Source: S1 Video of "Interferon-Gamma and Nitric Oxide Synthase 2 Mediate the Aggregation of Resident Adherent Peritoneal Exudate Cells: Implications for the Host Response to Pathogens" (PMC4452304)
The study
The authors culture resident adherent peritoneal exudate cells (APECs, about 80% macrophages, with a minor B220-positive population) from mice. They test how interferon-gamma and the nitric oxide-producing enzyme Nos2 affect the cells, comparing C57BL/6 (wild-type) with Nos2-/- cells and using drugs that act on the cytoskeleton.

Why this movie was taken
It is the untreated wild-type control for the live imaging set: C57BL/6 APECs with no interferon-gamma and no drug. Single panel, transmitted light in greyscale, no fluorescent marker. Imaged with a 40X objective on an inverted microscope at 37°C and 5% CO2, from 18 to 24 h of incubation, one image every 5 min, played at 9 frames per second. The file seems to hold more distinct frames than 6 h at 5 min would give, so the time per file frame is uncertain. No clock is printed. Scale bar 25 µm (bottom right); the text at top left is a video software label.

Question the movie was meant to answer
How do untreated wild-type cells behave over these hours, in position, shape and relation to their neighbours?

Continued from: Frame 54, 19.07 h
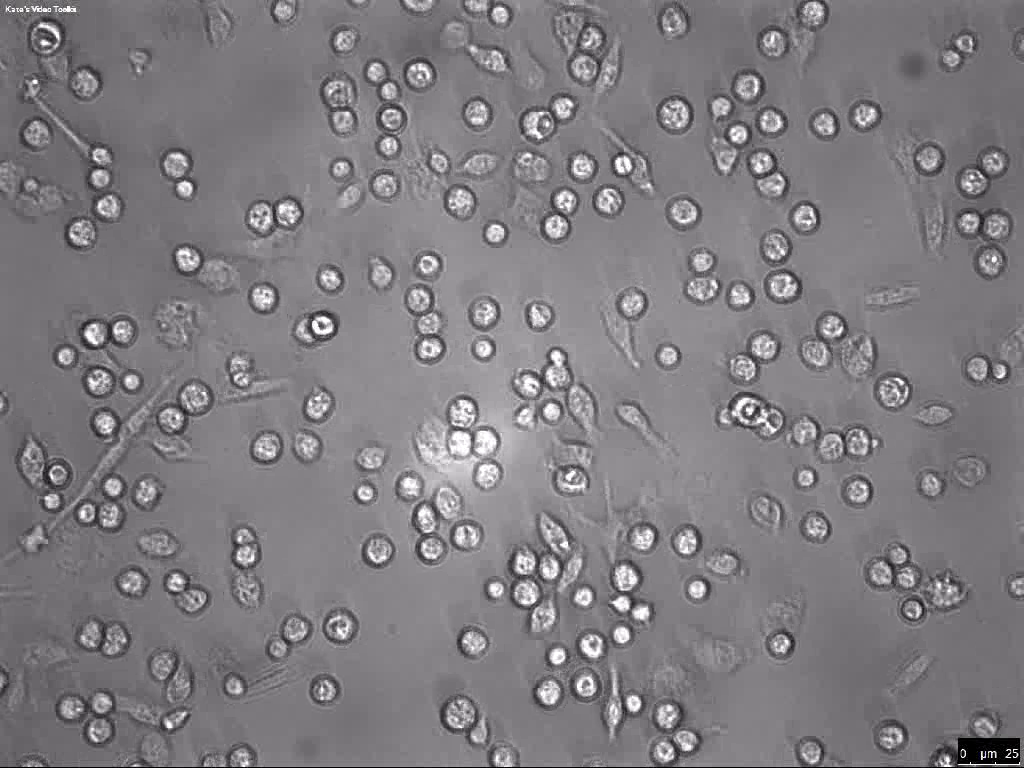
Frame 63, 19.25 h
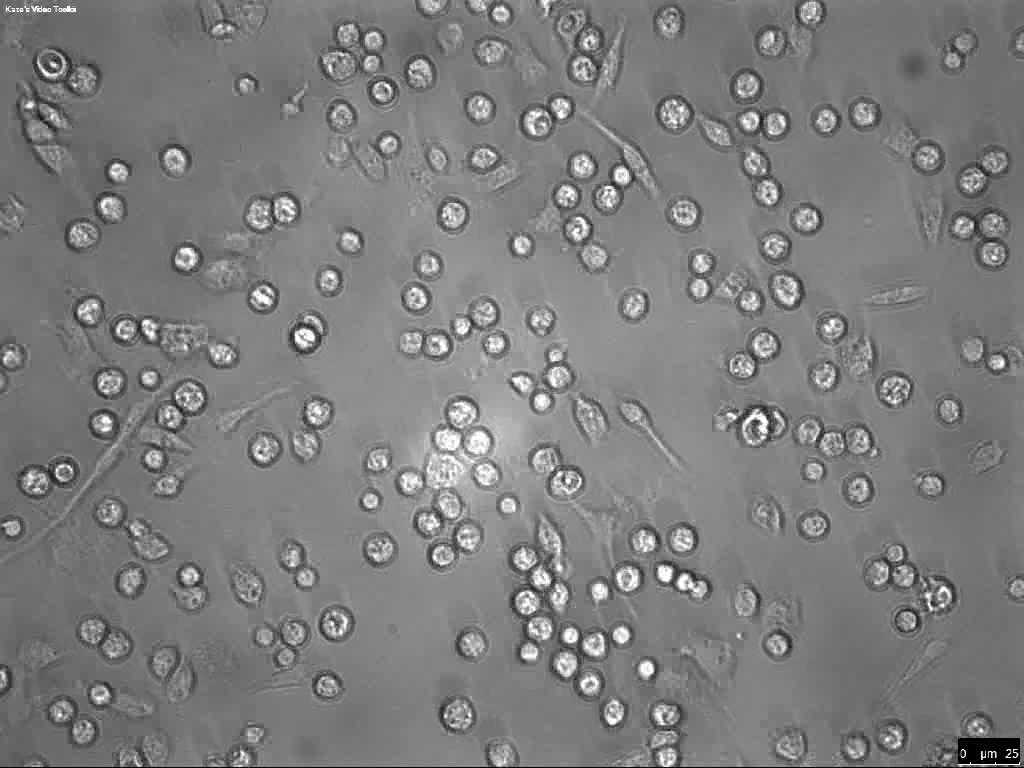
The wild-type macrophages keep rounding up and re-extending, and rounding here often leaves cells in closer contact. The ragged sheet beside the central trio gathers into a compact granular cell yet stays pressed against it, as expected if its substrate adhesions release while the cell-cell contact holds. Above and to the right, a spindle below a round cell appears to leave its partner, compact, and travel two to three cell widths to join a round pair. On the left and near the bottom, two more spindles become round, probably through cortical contraction.

Extension runs in parallel: the wedge-shaped cell right of the trio lengthens its tail steadily while its body stays put, so the process probably grows outward rather than trailing a moving cell. The long process at upper left gives way to short, pointed cell bodies. Small round cells regroup into a chain below centre. The vacuolated cell, the multi-branched macrophage and the long thin cell on the left remain anchored.

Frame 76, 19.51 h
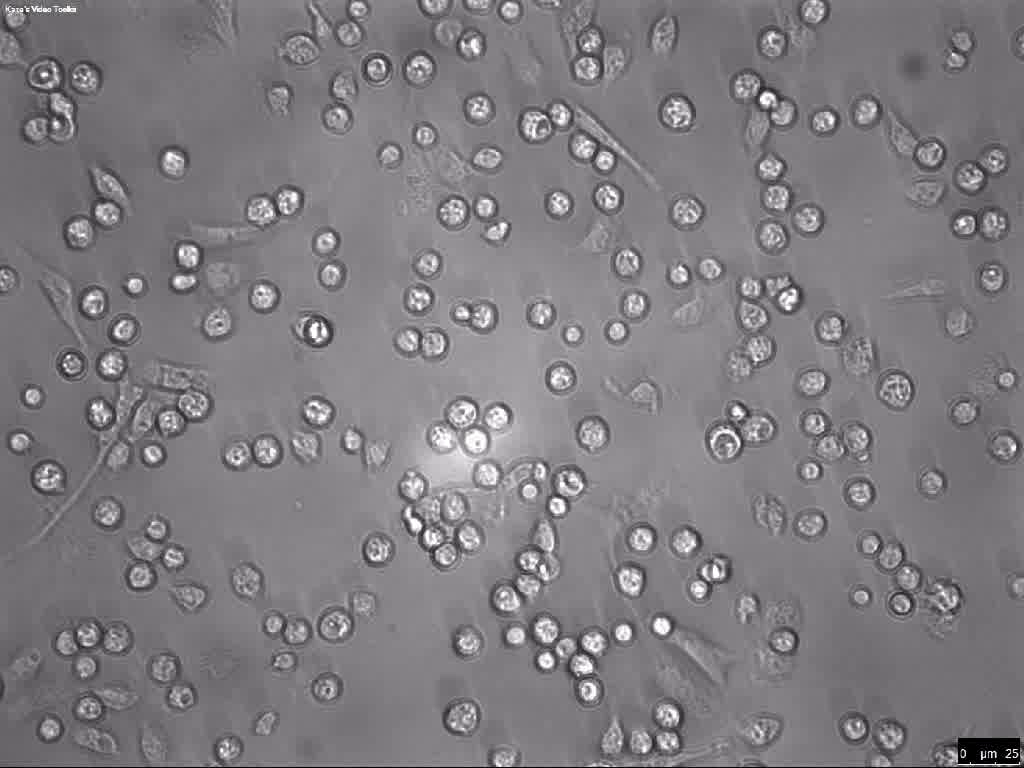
The wild-type macrophages can hold a polarised shape for some time and then lose it abruptly. The tailed cell right of the central trio keeps its long process through most of the interval. Its body then flattens, the tail disappears, and it ends as a ragged sheet with a short process on the opposite side, probably as tail adhesions release and actin protrusion restarts elsewhere. Its pointed neighbour instead rounds up gradually into a refractile cell without travelling, as expected from adhesion loss and cortical contraction.

The trio exchanges partners while its core stays together. An oval cell arrives from above, rounds up against it and slides to its right side, making four. The granular cell pressed below loosens, thins into faint extensions and no longer sits there as a compact body, so that contact was not permanent.

On the left, several round and flattened cells gather around the long thin cell, whose lower process persists. This crowding remains local, with no large aggregate or shared direction.

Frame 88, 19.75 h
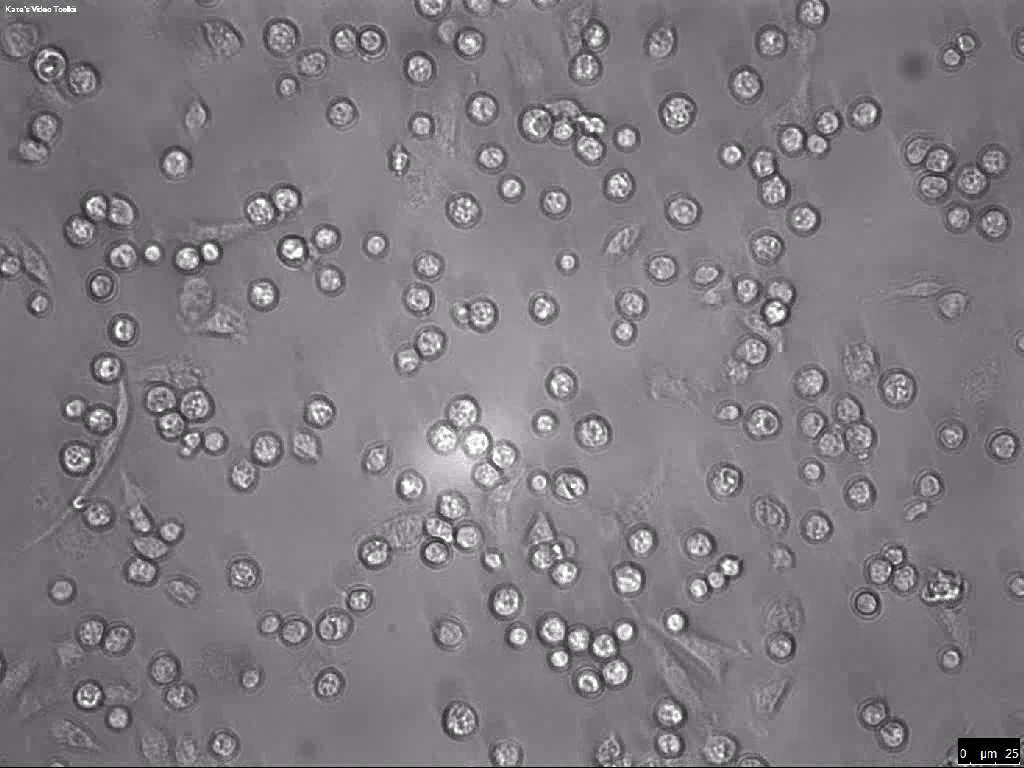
The wild-type macrophages keep cycling between flattened and rounded states, and one cell completes the cycle in this interval. The ragged sheet right of the central cluster gathers stepwise into a small rounded cell, then abruptly flattens again into a very thin sheet, as expected if adhesions release under cortical tension and actin protrusion then restarts. Above the centre, the long spindle holds its shape for most of the interval before its shaft disappears beside a tight group of cells, probably by fast tail retraction.

Rounding again brings neighbours together: at upper right, flattened cells become compact within a close group. The central cluster exchanges contacts without breaking up, as its right-hand member slides down to meet a round cell below. Elsewhere contacts fail. A second cell with a large compartment, farther right, leaves its partner while the compartment loses its clear outline, perhaps by remodelling or tilting. The crowd around the long thin cell thins out, yet its lower process persists faintly.

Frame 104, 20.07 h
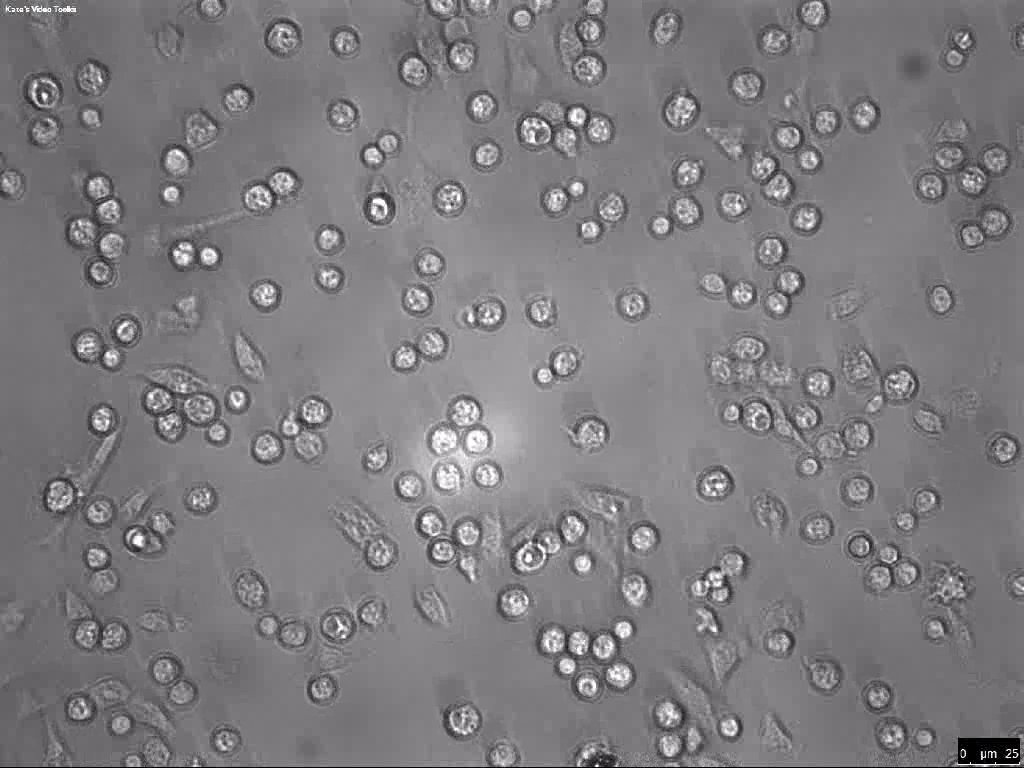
The wild-type macrophages still cycle between rounded and spread states, and even long-anchored cells now change form. Just right of the central cluster, the vacuolated macrophage that has held its place since 18.00 h turns granular, then flattens into a sheet by 20.01 h with a small bright body still inside, probably by actin-driven protrusion. A cell can thus keep a large compartment for about two hours and then spread. Below and right of centre, a large flattened macrophage keeps its branches until 19.97 h, then abruptly shortens into a small triangle, as expected if tail adhesions release under myosin tension. The long thin cell on the left also loses its upper stretch, so its anchoring was persistent but not permanent.

Above the flattening cell, a round cell draws out into a spindle and rounds up again. In the group below, one cell gains a large rounded compartment holding a bright body, perhaps after engulfing material, although uptake itself is not seen. Upper left of the centre, a strongly refractile cell climbs between four and five cell widths by 19.97 h and then turns back.

The central cluster settles into five cells and the V-shaped cluster below it holds. On the right, one cell keeps the spiky, ruffled outline it has shown since 18.24 h, so this is a lasting surface state and not an event of this interval.

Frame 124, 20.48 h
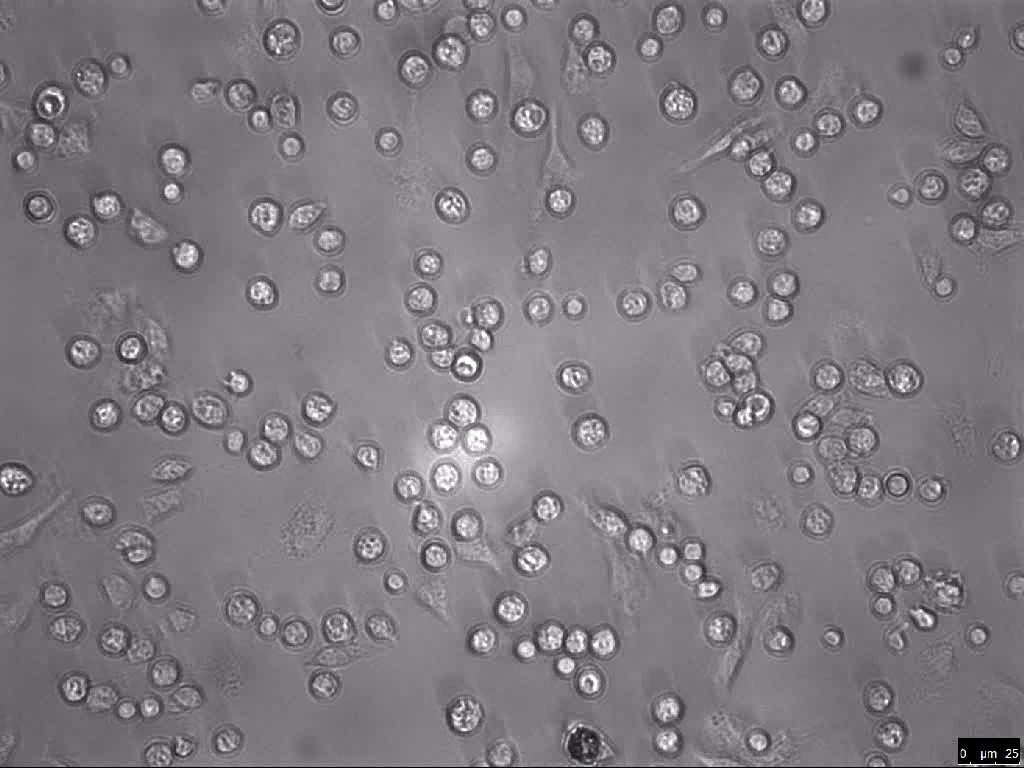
A single wild-type cell can cross several cell widths and change direction, while most macrophages still reshape locally. The strongly refractile cell with a dark crescent that had turned back above and left of the centre now travels six to seven cell widths down and across, taking its longest step last, and joins a group just above the central five. A tapered extension trails behind it early on, which favours active crawling over drift, although its earlier reversal shows that its heading is not fixed.

The thin, branched macrophage below right of centre stays flat. It fades to a very thin sheet while an oval cell climbs along it and comes to lie across its upper end by 20.42 h, so one cell can crawl over another's lamella. Beside it, a tight knot of small cells opens into a chain. Four flattened cells on the right crumple together, then round up in a tight group. At upper right, a sheet draws out late into a long spindle.

The compartment with the bright body persists before losing its outline, perhaps by remodelling or tilting. A dense, dark body at the lower edge moves fully into view inside a cell with a pointed tail, probably cargo or pigment carried by a macrophage. The spiky cell on the right keeps its ruffled outline. The V-shaped cluster loses members, but its core and the central five hold.

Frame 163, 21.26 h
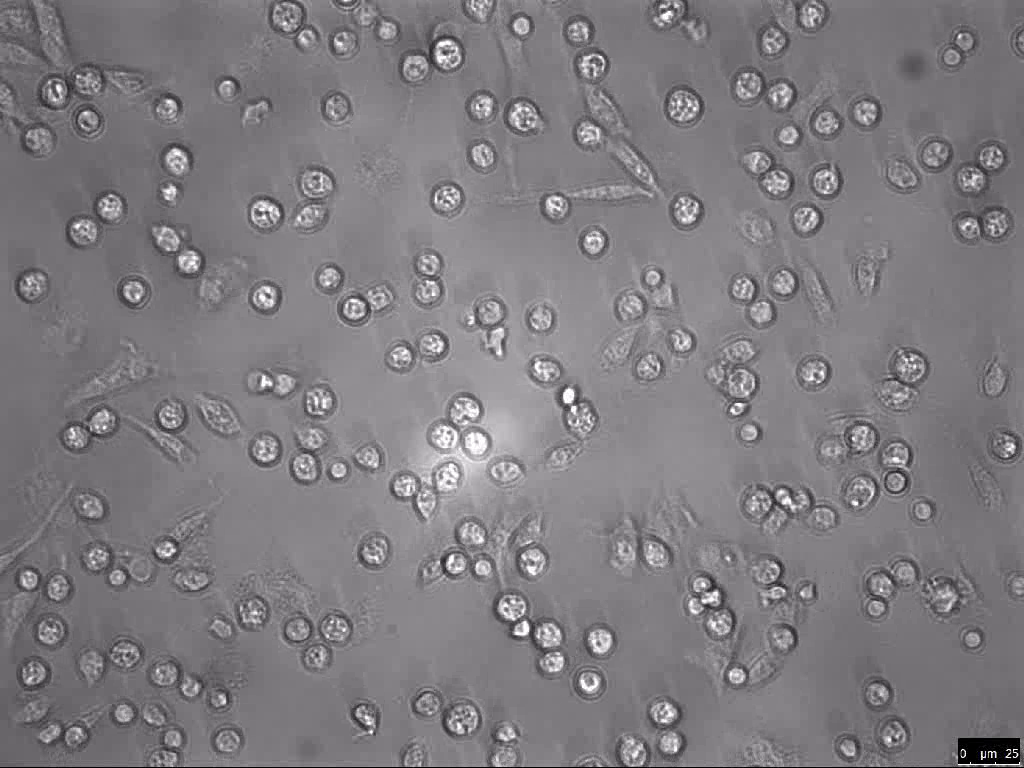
The wild-type macrophages can thicken again from a very thin sheet and re-extend. Below right of centre, the branched macrophage narrows from 20.52 h into a spindle with a long process. Its width varies, and it briefly opens into two arms at 20.92 h. An oval cell meanwhile moves onto its upper end and is round by 21.14 h. The thin process and side arms still show beneath that round cell, then are gone by 21.20 h, leaving only faint sheets. Tail release under myosin tension would explain this, but flattening below visibility could also contribute. By 21.26 h two oval cells occupy the site.

Above the centre, a cell with an upward process becomes three-armed, then a spindle with a long tail almost at right angles to its former axis. Probably competing protrusions are resolved when one wins and the others retract. The spindle between two round cells at upper left persists, then shortens late.

Contacts remain selective: the group above the central cluster disperses, while the central trio holds. Small cells change position around a large round cell nearby, which barely moves. Flattened cells become more prominent at the upper-left corner, so spreading continues alongside rounding.

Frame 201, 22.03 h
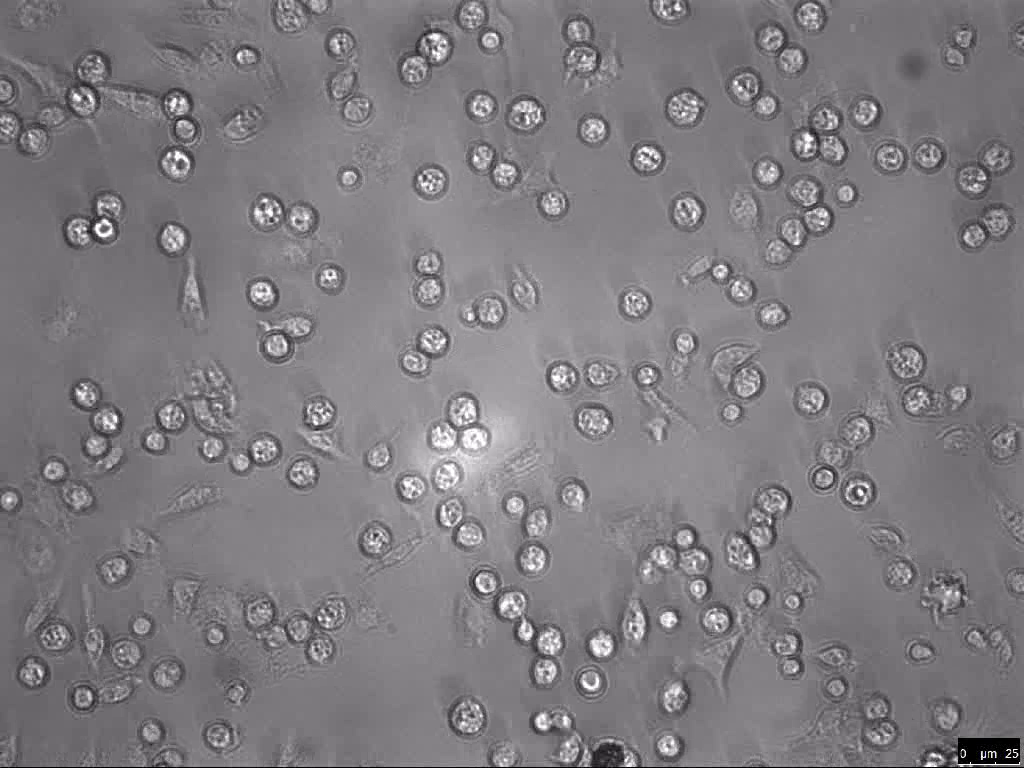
The wild-type macrophages are still building long processes and losing them, by more than one route. A macrophage at the right edge of the central trio slides down along it and leaves a long, thin process behind by 21.7 h, so this is probably a trailing tail. It shortens by 21.93 h and is gone by 22.0 h, when the compact body lies just below the trio, as expected if rear adhesions release under myosin tension. The trio does not move, so this traction leaves its contacts intact. A thin, striated sheet nearby is a different cell, since the two are visible together. The horizontal spindle above the centre instead persists until 21.87 h, then opens into three arms and thins to a faint sheet over several images, which suggests spreading and not recoil.

On the left, two neighbours change in opposite directions. An oblique spindle fades into a very thin sheet, while a round cell beside it becomes pointed and draws out into an upright spindle by 21.77 h, its tip toward its former round partner.

Below right of centre, two flattened neighbours separate. One shifts toward a round pair and narrows to a spindle; the other probably rounds up beside a knot of small cells, which has left its large partner and later loosens. Nearby, a triangular macrophage sharpens a tail, then shortens it.

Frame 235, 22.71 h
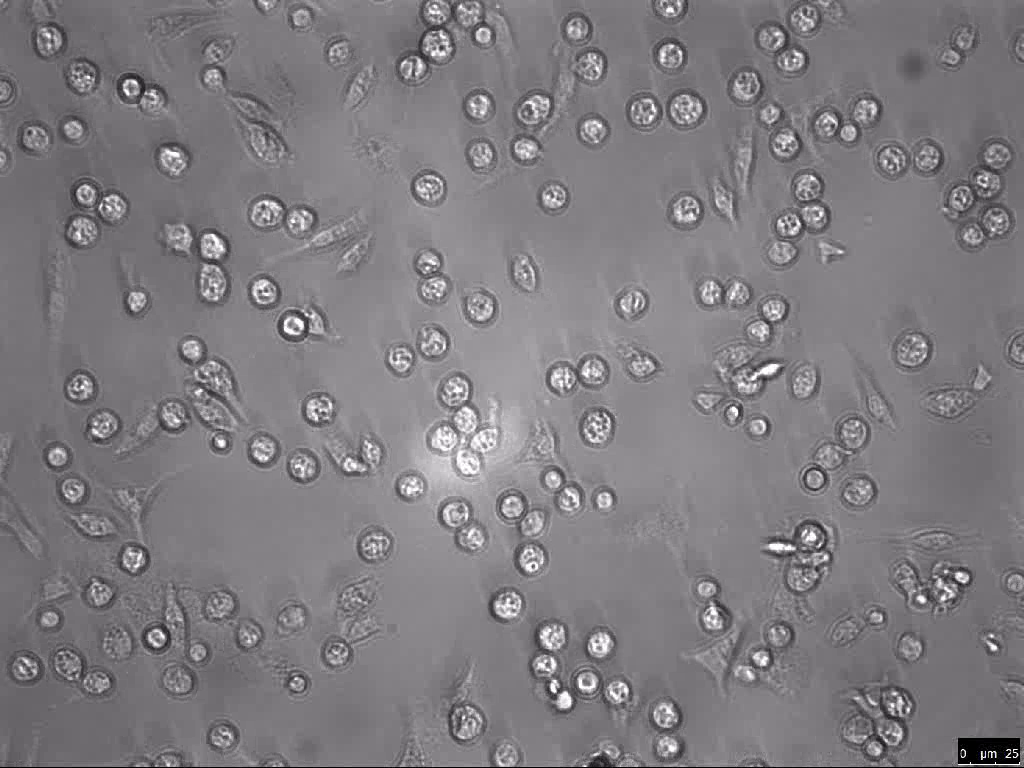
The wild-type macrophages still alternate between spreading and rounding, and even their longest-lasting contacts now rearrange. Beside the central trio, a flattened cell becomes a triangle by 22.5 h, then probably rounds against it. The trio opens into a looser five-cell group as its members shift, so its core was stable but not locked together.

The thin, striated sheet nearby first thickens into an oval, then spreads into a triangle, as expected if contraction gives way to renewed protrusion. On the left, the upright spindle lasts until about 22.4 h, then two stacked rounded cells occupy its place, suggesting fast tail retraction.

Below right of centre, the knot of small cells lines up, leaves the site and disperses, while the triangular macrophage stays anchored. On the right, two very refractile cells become needle-shaped against neighbours, perhaps squeezing over them. The spiky cell farther right keeps its ruffled outline in place while small refractile cells or fragments press against it, so there is no clear sign that it is breaking up; uptake is not seen.

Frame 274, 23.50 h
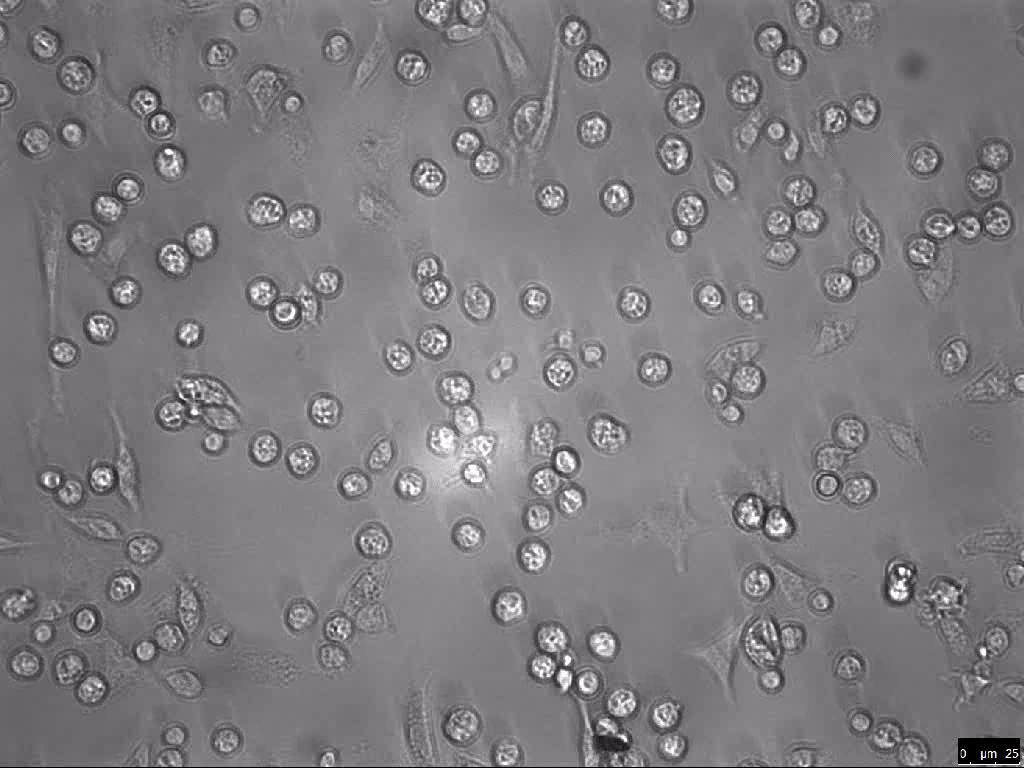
The wild-type macrophages now show that a contact can persist while the cells forming it move. On the right, the knot with a needle-shaped member resolves by 22.97 h into two refractile cells, which stay pressed together as the pair swings from upright to horizontal and shifts sideways. This suggests firmer adhesion to each other than to the substrate, with crawling or passive turning both possible. The needles are gone by 22.83 h, so those shapes were brief.

The triangular cell beside the central group sends out a long process, then draws it in image by image between 22.87 and 23.09 h while its body stays put. This suggests progressive retraction under contraction, not sudden rear release. Below right of centre, a very thin sheet instead develops several arms. Beside the anchored triangular macrophage, a granular sheet gathers late into a compact oval with a large internal compartment. Bright fragments lie against it at 23.36 h, but uptake cannot be confirmed.

The central group holds. Near the left edge, a flat cell draws out into a long, thin shape with a slender lower process; it lies away from the site of the earlier long thin cell, so it is probably a different one.

